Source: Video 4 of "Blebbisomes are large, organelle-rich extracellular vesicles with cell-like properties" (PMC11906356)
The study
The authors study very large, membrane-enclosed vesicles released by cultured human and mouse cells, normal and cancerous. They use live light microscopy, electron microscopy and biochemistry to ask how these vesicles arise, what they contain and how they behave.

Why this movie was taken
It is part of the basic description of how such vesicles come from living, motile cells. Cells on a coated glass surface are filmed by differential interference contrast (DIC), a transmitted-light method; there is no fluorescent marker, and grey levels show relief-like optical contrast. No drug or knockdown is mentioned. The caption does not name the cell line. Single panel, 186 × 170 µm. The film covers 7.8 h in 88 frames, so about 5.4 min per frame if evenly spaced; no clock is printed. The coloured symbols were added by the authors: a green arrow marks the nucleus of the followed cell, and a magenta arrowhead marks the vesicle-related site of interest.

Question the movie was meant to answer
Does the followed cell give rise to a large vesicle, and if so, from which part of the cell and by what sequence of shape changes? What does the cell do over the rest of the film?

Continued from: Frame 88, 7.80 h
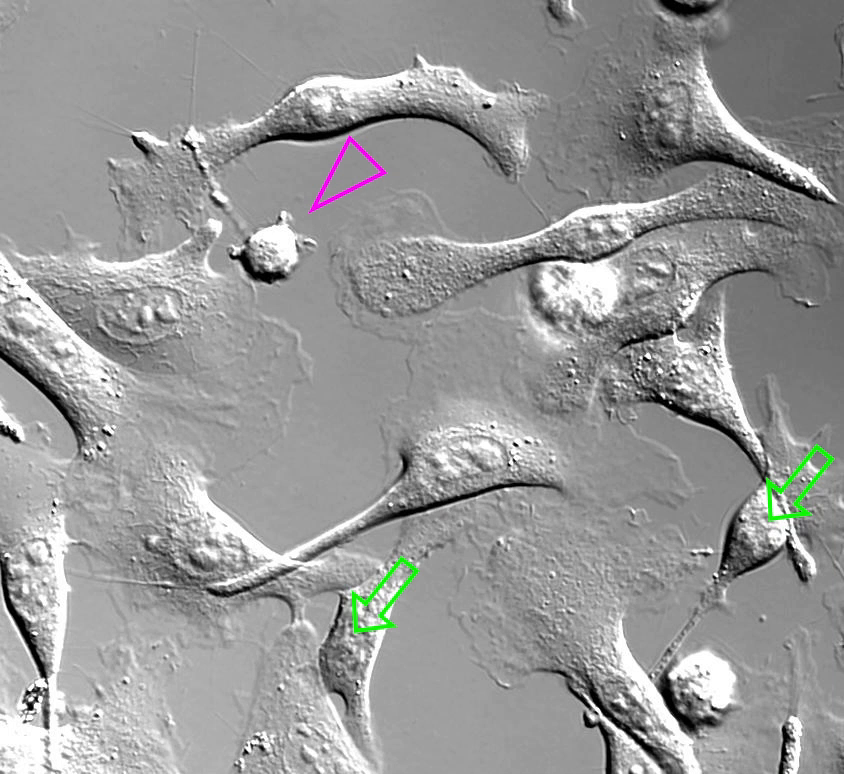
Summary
These cells crawl by pushing out flat lamellae, gripping the glass and hauling in their rears, probably with myosin. From 0 to 1 h, the followed cell advanced, met neighbours and stalled, consistent with contact inhibition. It then repolarised, drawing out a first tail about 45 µm long by 1.97 h, which recoiled into the body within about 5 min at 2.06 h. After reversing its front, it left a second, swollen foot gripping the glass (3.2–3.7 h). As the body moved away, the shaft thinned, beaded and reached about 90 µm (4.03 h). The cell then rounded for mitosis (4.48 h) while the foot condensed into a compact body. The shaft collapsed into this body at 5.02–5.20 h, as the cell divided. The daughters respread, crawled apart and lost their connector by 7.26 h. The vesicle, about 11 µm across and without a visible nucleus, persisted to 7.80 h, held by fine strands and neighbours. Small knobs came and went on its surface, consistent with blebbing.

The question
Yes: the followed cell very probably gives rise to a large vesicle from its trailing end, not from its front or the division furrow. The sequence is an anchored, swollen foot (3.23–3.68 h), a stretched and beaded shaft (3.77–4.03 h), condensation of the foot (4.48–4.93 h) and shaft recoil into it (5.02–5.20 h). The parent meanwhile divides, and its daughters resume crawling. The movie answers origin and shape sequence clearly, but severance only partly. The break is unseen. It most likely falls between 5.02 and 5.11 h on the cell side, when shaft, bead and the fibres at the cell vanish from their places together and the fragment jumps about 4 µm away from the cell. DIC cannot prove membrane closure. The vesicle remains tethered, so free release is not shown.

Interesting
First, the shaft was lost during cell division, after about half an hour of rounding. Rounding tension might help sever it: contractility can cut retraction fibres of dividing Ras-activated cells (PMC7614879). In another film of this study, a cell also rounded before losing the shaft to its vesicle, but respread without visibly dividing, so rounding may matter more than mitosis (low confidence). Compare shedding with and without a CDK1 inhibitor or a ROCK inhibitor.

Second, the same cell's first tail recoiled, as did most neighbours' tails, whereas the swollen, firmly gripping foot stayed behind. Adhesion lifetime and shaft thinning may decide between recoil and shedding (moderate confidence); in endothelial cells, failed rear detachment under high contractility fragments migrating cells (PMC7842960). However, a neighbour's swollen tip was reabsorbed, so swelling alone is insufficient. Image paxillin and membrane together, vary coating density, and laser-cut shafts.

Third, the vesicle condensed, rounded up again after being stretched at 6.81 h, formed transient knobs and apparently kept the tip of a neighbour's arm when that arm broke and recoiled (7.17–7.35 h). It may have its own contractile cortex, as nucleus-free fragments of other cells can bleb with myosin II (PMC4552846), and may collect material from other cells (cortex and capture moderately likely; fusion speculative). Film it every few seconds, label actin, inhibit myosin in the isolated vesicle, and test membrane and content mixing between differently labelled cells.

